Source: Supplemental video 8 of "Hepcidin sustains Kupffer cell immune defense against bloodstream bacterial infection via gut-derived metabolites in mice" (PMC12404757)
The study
The authors inject bacteria into the blood of mice with or without the iron-regulating hormone hepcidin, image the living liver by confocal intravital microscopy, and test how gut microbes and their metabolites relate to the behaviour of Kupffer cells, the resident macrophages of the liver sinusoids.

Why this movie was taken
It is part of a test of indole-3-propionic acid (IPA), a tryptophan derivative made by gut bacteria. Both panels show liver of hepcidin-knockout (Hamp1-/-) mice given GFP-labelled E. coli. Left: control, gavaged with sterile PBS for 7 days; right: gavaged with IPA for 7 days. Labels give Kupffer cells in blue and E. coli in green. The printed clock runs from 00:00:00 to 00:25:07; its units are not stated and it may be playback time. Time since injection is not stated, and no scale bar is visible.

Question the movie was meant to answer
Does IPA pretreatment change how Kupffer cells capture circulating E. coli in Hamp1-/- mice, and if so, how?

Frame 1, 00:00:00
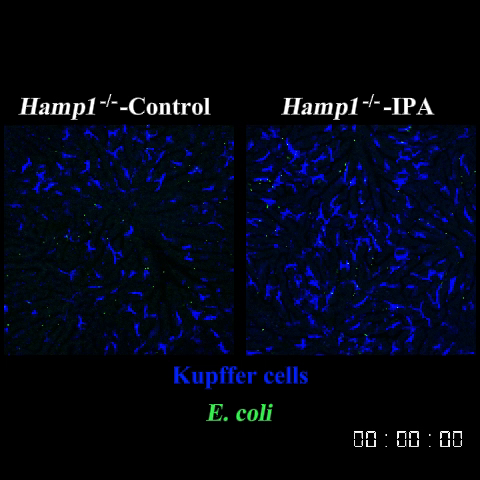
The liver is filtering E. coli from the blood. Kupffer cells, its resident macrophages, sit inside the sinusoids, anchored to the endothelium with processes reaching into the slow flow from portal vessels to the central vein. In other studies they catch passing bacteria under flow, then engulf and kill them; CRIg is one receptor for this, while capture of Gram-negative bacteria such as E. coli depends more on complement C3 coating, through receptors that are not fully defined [PMC13722319]. Hepcidin loss raises systemic iron and, the authors suspect, alters gut microbes and their metabolites; the experiment asks whether supplying one of these, IPA, changes capture.

Before any capture can be followed, the Kupffer cell populations already differ: labelled cells cover about 12% of the IPA-treated field and 6% of the control, and are often larger and branched with IPA. IPA may expand or maintain the population, or alter its shape or marker level. Lobular position explains part of the pattern at most: the control sinusoids converge on one region, probably around a central vein, and the IPA field holds about three such convergences. Labelled cells thin out near them in both livers, yet at the same distance from a convergence the IPA field is still about twice as densely covered.

E. coli have reached both livers as scattered small points. About half lie on Kupffer cells with IPA and under a quarter in the control; the rest lie apart, perhaps in flow or on endothelium. Little has accumulated, suggesting early capture, but one frame cannot separate bound from passing bacteria.

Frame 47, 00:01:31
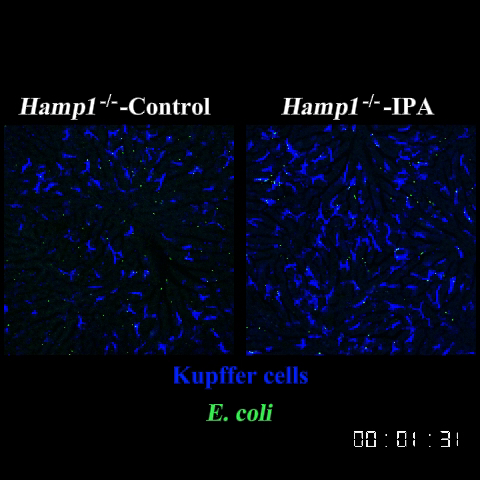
Kupffer cells in the IPA-treated liver have begun arresting E. coli from the flow. On several cells, including a branched one near the upper convergence of sinusoids, a ring-shaped one and a cluster near one edge, bacterial signal appears within the first third to half of the interval and then stays put, with more points joining in the cluster. Persistence on a stationary cell distinguishes binding from passage, which the first frame could not do. Receptor-mediated adhesion probably comes first; engulfment cannot be resolved here.

Control Kupffer cells also capture, with at least one holding a bacterium across successive frames, but such sites are fewer. Most control bacteria change position between frames, and several briefly line the dark converging vessel, consistent with uncaptured cells draining away.

The Kupffer cells keep their positions and shapes, so the catch grows without recruitment. Greater capture with IPA could reflect simply more cells, better binding per cell, or uneven bacterial delivery.

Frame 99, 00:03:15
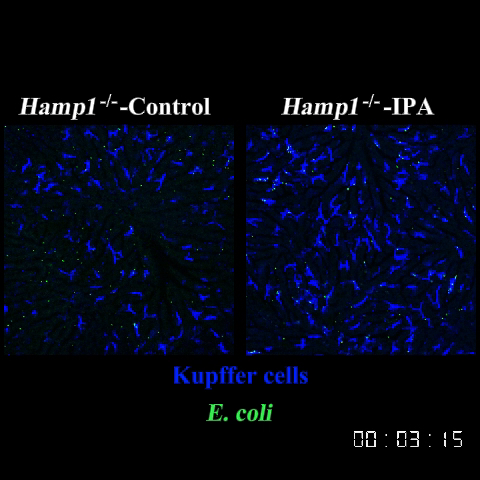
Kupffer cells in the IPA-treated liver are now loading up individually, and the catch is concentrating on a subset of them: about 34 of some 120 labelled cells hold bacteria through most of the interval. The edge cluster keeps its bacteria, a branched cell near the upper edge goes from one or two points to a short chain, mostly late in the interval, and a cell at the opposite side also gains signal. A bright spot below the upper convergence persists from mid-interval. Many neighbours stay empty, so cell number alone does not set capture; local flow or receptor level probably matters too.

The ring-shaped cell brightens early, then loses more than half of its signal, but one bacterial point stays fixed on its upper rim throughout. Partial detachment, a focus shift, or GFP quenching after uptake could explain the fall.

Control Kupffer cells still bind: one low in the field becomes steadily brighter, and about ten labelled cells now hold bacteria. But most E. coli there lie apart from labelled cells, and many of these have stopped moving. About half are in the same place from one view to the next, against under a third in the previous interval, so bacteria are arresting in the control sinusoids without a visible Kupffer cell, probably on endothelium or on Kupffer cells too faint to see. The Kupffer cells themselves remain in place.

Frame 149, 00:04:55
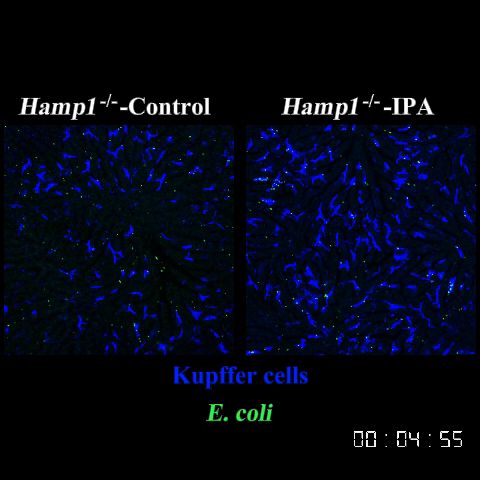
Kupffer cells in the IPA-treated liver keep adding bacteria at sites that had already caught some, so their catch builds up over repeated captures, and more cells join: about 50 now hold bacteria through most of the interval. The edge cluster holds its bacteria and gains a short row of points on and beside adjacent cells by mid-interval, and a cell low in the field brightens late. The cell at the opposite edge stays loaded. Signal on the upper branched cell rises and falls, so its chain is not clear evidence of steady loading.

Not every arrest lasts: the spot below the upper convergence is lost in this interval, so its earlier persistence was probably temporary adhesion. Another bacterium stays beside labelled cells, perhaps on endothelium or an unseen process.

Control Kupffer cells remain competent. The low cell retains signal, now spread along its body, a row of small labelled cells beside the dark converging vessel each holds a point or two, and about 18 of some 80 labelled cells are loaded. Yet more than twice as many held sites lie off labelled cells, where over half of the bacteria recur in place from view to view. The control sinusoids therefore arrest many E. coli without visible Kupffer capture. Several bacteria appear in the converging vessel at the end, some drawn out by motion during scanning; similar brief streaks with IPA show that flow still delivers bacteria in both livers.

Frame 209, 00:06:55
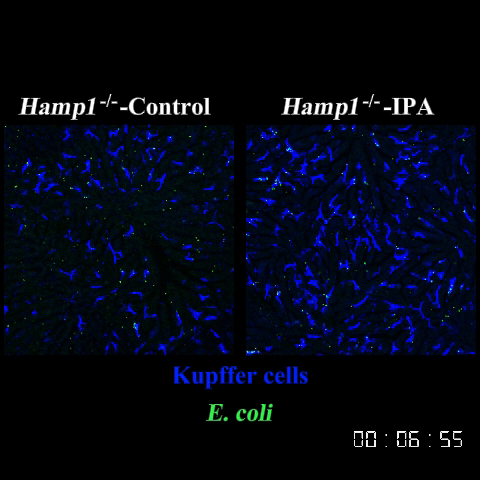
Capture in the IPA-treated liver is now mostly consolidation: Kupffer cells that already hold E. coli keep them, and a few sites add more. The edge cluster, the cell low in the field and the cell at the opposite edge all stay loaded. Just below the upper convergence, where an earlier arrest was lost, bacterial signal beside labelled cells persists from mid-interval, so this spot can apparently catch bacteria repeatedly, perhaps because of local flow or an unseen Kupffer process. By contrast, a small group between cells in mid-field thins to about one point by the end, as expected for bacteria held without firm binding. A looser group of five or six bacteria has gathered off labelled cells, just below the loaded cell at the opposite edge, so IPA does not abolish arrest away from visible Kupffer cells.

The low control Kupffer cell gathers its brightest, most compact signal so far, so without IPA a cell can still capture strongly. This could mean added bacteria or bound ones being drawn together, possibly during uptake. Two upper control cells also take up a point late in the interval and keep it. Most control E. coli still lie off labelled cells, about half of them fixed from view to view. Kupffer cells stay in place, so the difference still looks like more capturing sites with IPA; higher efficiency per cell remains unproven.

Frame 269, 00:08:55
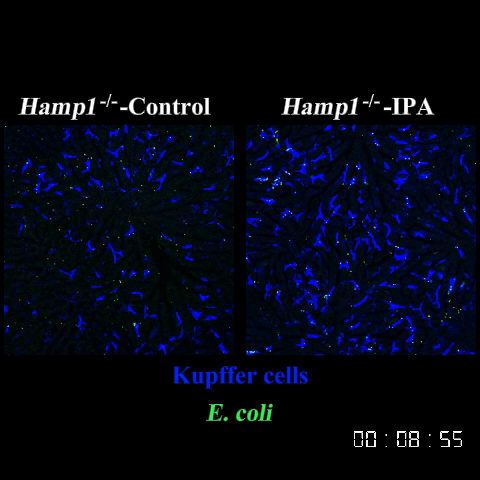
Kupffer cells in the IPA-treated liver are turning contacts into stable captures. Just below the upper convergence, two bacterial points persist throughout and more join them late, now mostly on labelled cells, so the repeated arrests there look like Kupffer capture rather than endothelial adhesion alone. The edge cluster gains about a fifth more bacterial signal, with points overlapping its cells; processes may be drawing bound bacteria onto the cell body, although newly caught bacteria would look the same. The low cell keeps its bacteria with somewhat less signal than before. A bright clump near the upper branched cell appears only at the end, so it may be passing.

The low control Kupffer cell holds its compact signal through most of the interval, with no clear net loss. Two upper control cells keep the single bacteria they caught at the end of the previous interval, and in all about 22 labelled cells are loaded. Most control bacteria remain off labelled cells, roughly half of them fixed in place from view to view and the rest passing, some within the converging vessel. Labelled cells stay put in both livers, so resident cells still account for the capture seen on them.

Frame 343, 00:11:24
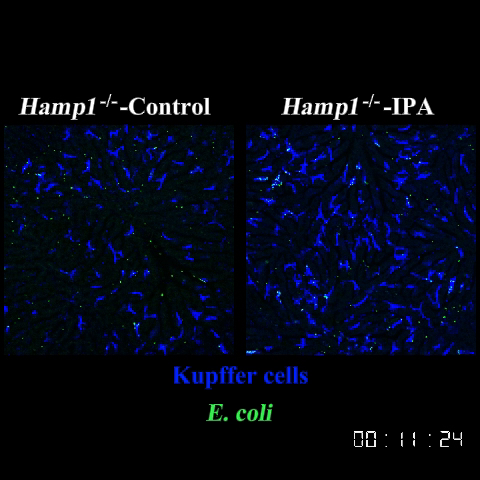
Kupffer cells in the IPA-treated liver are retaining earlier catches, but their total has stopped rising: the number of bacteria on labelled cells stays near 120 per view, with local gains offset by losses. The edge cluster stays densely studded. A cell beside the upper convergence goes from about one point to two or three, and a low cell toward the cluster's side brightens. The ring-shaped cell shows the turnover: the point it has held on its upper rim since early on is lost by mid-interval, and a new one settles on its lower limb. Bacteria just below the convergence stay on their cells, while one beside them and the looser group below the opposite edge cell hold off any labelled cell, suggesting endothelial adhesion or undetected Kupffer processes. The clump near the upper branched cell is gone by the next view, supporting passage.

The low control Kupffer cell dims to about two thirds by mid-interval and then partly recovers, so release, GFP loss or a focus shift is followed by renewed signal. About 23 control cells hold bacteria, its largest number so far. Bacteria cross the converging vessel in many views and never stay there, as expected for free flow. Uneven delivery and Kupffer cell number still limit any claim about per-cell efficiency.

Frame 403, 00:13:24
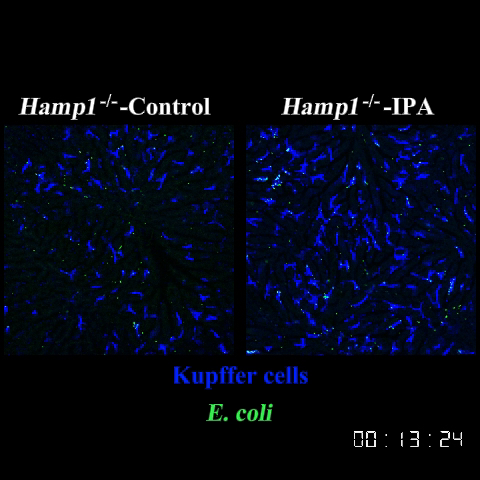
Kupffer cells in the IPA-treated liver are mainly holding what they have caught, with little net gain, as unbound E. coli keep passing. The edge cluster, the low cell and the cell at the opposite edge stay loaded throughout. The low cell's signal looks broader at the end, perhaps from another capture or bacteria spreading over its surface. Below the upper convergence, captured bacteria persist and another appears beside them late. The bacterium off any labelled cell also remains in place, strengthening the case for firm adhesion there, to endothelium or an undetected Kupffer process. A small group near the upper branched cell appears late and is gone by the end, as before, so bacteria can reach a Kupffer cell's neighbourhood without being retained.

The low control Kupffer cell also keeps its catch, as do about 20 others, so retention does not require IPA. Away from labelled cells about half of the control bacteria are fixed from view to view and the rest turn over. The converging vessel carries about two per view on average, none of them stationary, and their number shows no trend.

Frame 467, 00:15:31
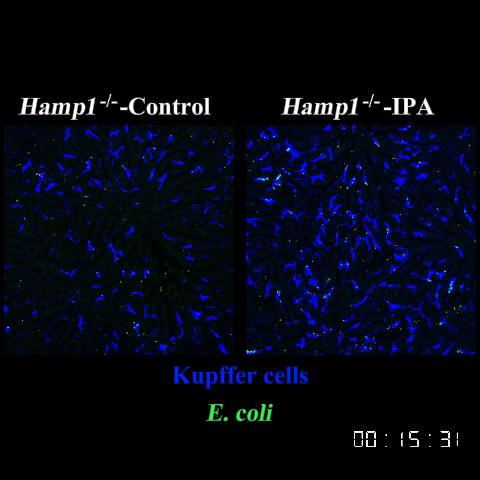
Kupffer cells in the IPA-treated liver begin to add to their catch again after the plateau, by spreading it over more cells: about 63 now hold bacteria through most of the interval, against 52 before, while individual sites still gain and lose. The edge cluster and the cell at the opposite edge stay loaded. A slender mid-field cell, empty until now, acquires a short row of bacteria from mid-interval and keeps it, probably from repeated arrests along one process.

The low IPA cell loses about a third of its bright signal, which breaks into several dimmer points along the cell, so bacteria may be redistributing over its surface; release, GFP loss after uptake or a focus shift could also dim it. Below the upper convergence, captured bacteria and the one off any labelled cell remain, while elongated signals appear beside them and vanish, as expected for passing bacteria.

The low control Kupffer cell again retains its catch, but the control as a whole moves the other way: about 15 cells are loaded, against 20 before, and fewer bacteria lie off labelled cells, so fewer may be circulating or staying arrested. Bacteria still cross the converging vessel in some views and not others. Labelled cells stay in place in both livers.

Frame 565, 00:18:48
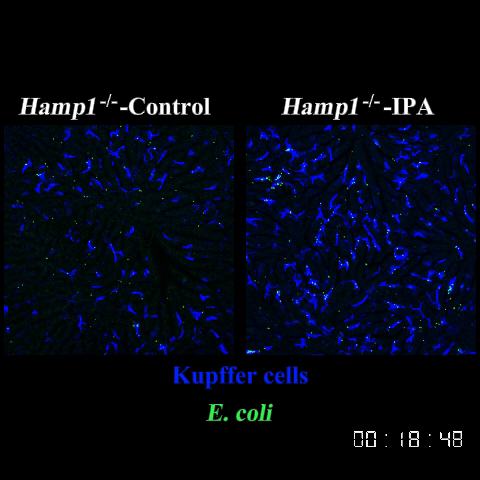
Kupffer cells in the IPA-treated liver keep adding to their catch, now spread over more than half of the labelled cells. From mid-interval, several slender mid-field cells carry rows of bacterial points that mostly remain to the end, and an elongated cell just below mid-field, at first only partly overlapped by bacteria, becomes brightly marked along its body. The ring-shaped cell keeps the point on its lower limb and gains two or three more, so a cell that already holds bacteria can still bind. The edge cluster stays loaded, with extra bacteria beside its cells at the end that may not yet be held. Its own signal no longer grows, so the gain comes from newly loaded cells rather than from the fullest ones.

Another bacterium stays fixed off labelled cells in mid-field, probably on endothelium or an undetected process, while an elongated group lower in the field passes through briefly.

The low control Kupffer cell retains its catch, and an upper control cell brightens to several points, but the control as a whole does not gain: about 15 cells stay loaded. Over half of the bacteria off labelled cells there change position between views, and those in the converging vessel never stay, as expected for flow.

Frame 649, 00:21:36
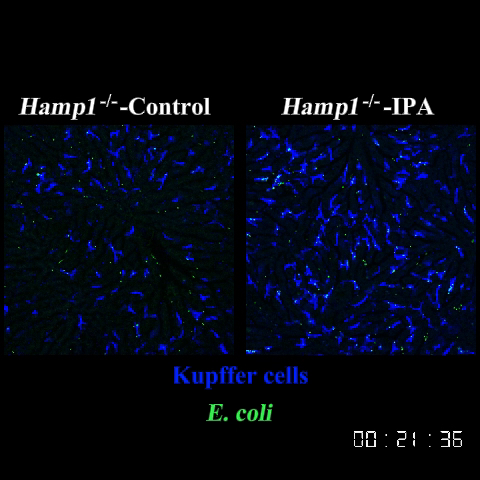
Kupffer cells in the IPA-treated liver are retaining most of their catch and adding slowly to it, while unbound E. coli turn over around them. The edge cluster, the upper branched cell and the cell at the opposite edge stay loaded, and bacterial points remain along several slender mid-field cells, so those rows represent lasting binding. Some bacteria beside the cluster at the start are gone at the end, suggesting that they were never firmly held.

From mid-interval, a small group of bacteria collects in mid-field off any labelled cell and remains. Endothelial adhesion, slow local flow or an undetected Kupffer process could hold it. Another group beside the upper convergence appears late and disappears, as expected for passage.

In the control, the upper outer Kupffer cell that has carried bacteria since 00:06:55 keeps its compact signal, and a small cell near the upper edge takes up one bacterium early and holds it. The low cell, by contrast, loses about a third of its signal. About 19 control cells are loaded, so capture there is distributed but sparse. Bacteria again cross the converging vessel without staying. The stationary Kupffer cells still favour more capture sites with IPA, and a larger share of them is loaded, over half against about a quarter.

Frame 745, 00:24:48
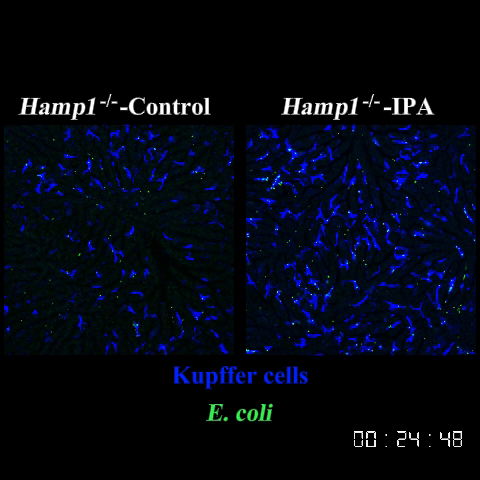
Kupffer cells in the IPA-treated liver hold a distributed catch that is still growing slightly, while free E. coli turn over. The edge cluster, the cell at the opposite edge and several slender mid-field cells stay marked. The mid-field group off labelled cells thins from mid-interval to about two points, so part of that adhesion was reversible; the looser group below the opposite edge cell, also off labelled cells, stays.

The low control Kupffer cell doubles its signal from mid-interval and ends with several points along its body, so it can still bind bacteria late without IPA. The upper outer control cell dims by about half but keeps bacteria, ending a retention that has lasted most of the movie only partly. Control bacteria off labelled cells have become fewer and about two thirds of them now move between views, so stationary arrest away from Kupffer cells is fading there. Bacteria pass through the converging vessel in some views and not others, as sparse sampling of flow would give.

Overall, the movie shows more Kupffer capture sites with IPA, on stationary resident cells, and by now about twice as many bacteria per labelled area as in the control. That hints at better capture or retention per cell, but differences in bacterial delivery or imaged region could produce it. Killing remains unshown.

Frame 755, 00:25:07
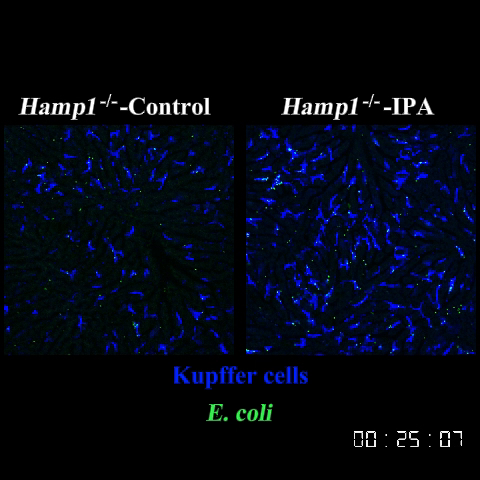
Kupffer cells in the IPA-treated liver simply hold their catch over this short last interval, with no clear net gain. The edge cluster stays densely studded, the cell at the opposite edge remains loaded, and the ring-shaped cell and several slender mid-field cells keep their points. This stability contrasts with unbound E. coli: an elongated group near the opposite edge is gone at the end, while a faint elongated signal appears below the upper convergence only then, both as expected for bacteria in flow. Some bacteria still stay fixed off labelled cells, including the loose group below the opposite edge cell, so endothelium or undetected Kupffer processes probably hold some.

The low control Kupffer cell also keeps its bacteria, with more signal beside it at the end that may not be bound, and about 25 control cells in all carry bacteria. Elongated bacteria appear at the head of the converging vessel mid-interval and are absent at the end, so E. coli are still passing through. With bacteria still circulating, neither liver has finished clearing them, and my overall reading stands.

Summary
The liver filters E. coli from blood through Kupffer cells anchored in the sinusoids, which bind passing bacteria. At 00:00:00 labelled Kupffer cells already cover about 12% of the IPA-treated field and 6% of the control, and few bacteria are held in either liver. With IPA, bacteria on labelled cells rise from about 35-50 per view at the start to about 120 by 00:08:55, level off until 00:13:24, then rise again to nearly 150 at 00:25:07 as the catch spreads to slender mid-field cells. Loaded cells go from about 13 to about 70 of some 120. In the control, bacteria on labelled cells rise from about 15 to 35 per view and about 15-25 of some 80 cells are loaded from 00:04:55 on, with little further gain. Most control bacteria lie off labelled cells until late, and about half of these stay fixed from one view to the next between 00:01:31 and 00:13:24, so they are arrested rather than simply circulating; their number then falls. Individual sites fluctuate, so capture is partly reversible, or signal fades through GFP loss or focus shifts. Labelled cells stay in place, so resident cells, not visible recruits, account for the capture on them. Engulfment and killing are not resolved.

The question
Partly. After IPA, more Kupffer cells hold E. coli, and the catch builds up: compare 00:00:00 with 00:04:55, 00:08:55 and 00:18:48, and its persistence at 00:25:07. Control cells bind and retain bacteria too, but at fewer sites, so IPA appears to increase capture rather than create the ability. The larger labelled population, present from 00:00:00, accounts for much of the difference. It is probably not all: bacteria per labelled area are similar early on but about 1.6 times higher with IPA by the end, and over half of labelled cells are loaded against about a quarter. That fits better binding, longer retention or greater delivery, which this movie cannot separate; in other work IPA raised macrophage phagocytosis through the aryl hydrocarbon receptor [PMC9589056]. The movie offers one field per condition, with no pre-gavage view. In the same study's other movies most untreated Hamp1-/- fields are as sparse as this control (about 5-7% labelled), but one reaches 11%, close to the IPA field and to wild type (11-13%), so field and animal variation matter. Counts per cell across several mice are needed.

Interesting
1. Kupffer cells load very unevenly: the IPA edge cluster fills by about 00:09:30 and then stops gaining, while neighbours stay nearly empty and other cells start loading only after 00:13:24. Local flow, lobular position, receptor level or saturation could decide this. I am confident of the unevenness, not the cause. Tracking flow with beads, then staining the same cells for CRIg and zonation markers, would test it.

2. Many E. coli stop off labelled cells, and far more so in the control: about 30-45 such held sites per interval between 00:01:31 and 00:13:24, against 7-24 with IPA, where one loose group lasts from about 00:05:00 to the end. They appear during the movie, so they are not fixed tissue fluorescence. Endothelium or undetected Kupffer cells could hold them, perhaps because bacteria missed by Kupffer cells lodge elsewhere. I am confident of the arrest and unsure of the holder. Endothelial co-labelling, z-stacks and Kupffer cell depletion would separate these.

3. Bacteria in the control's converging vessel almost never occupy the same place in two successive views, unlike those in the sinusoids, so they are in flow; about two are present per view, with no trend and no link from one view to the next. They fit uncaptured cells leaving through a central vein, but flow direction cannot be read, and sparse sampling explains their comings and goings. Faster imaging with a plasma dye, and paired bacterial counts from portal and hepatic vein blood, would test escape.

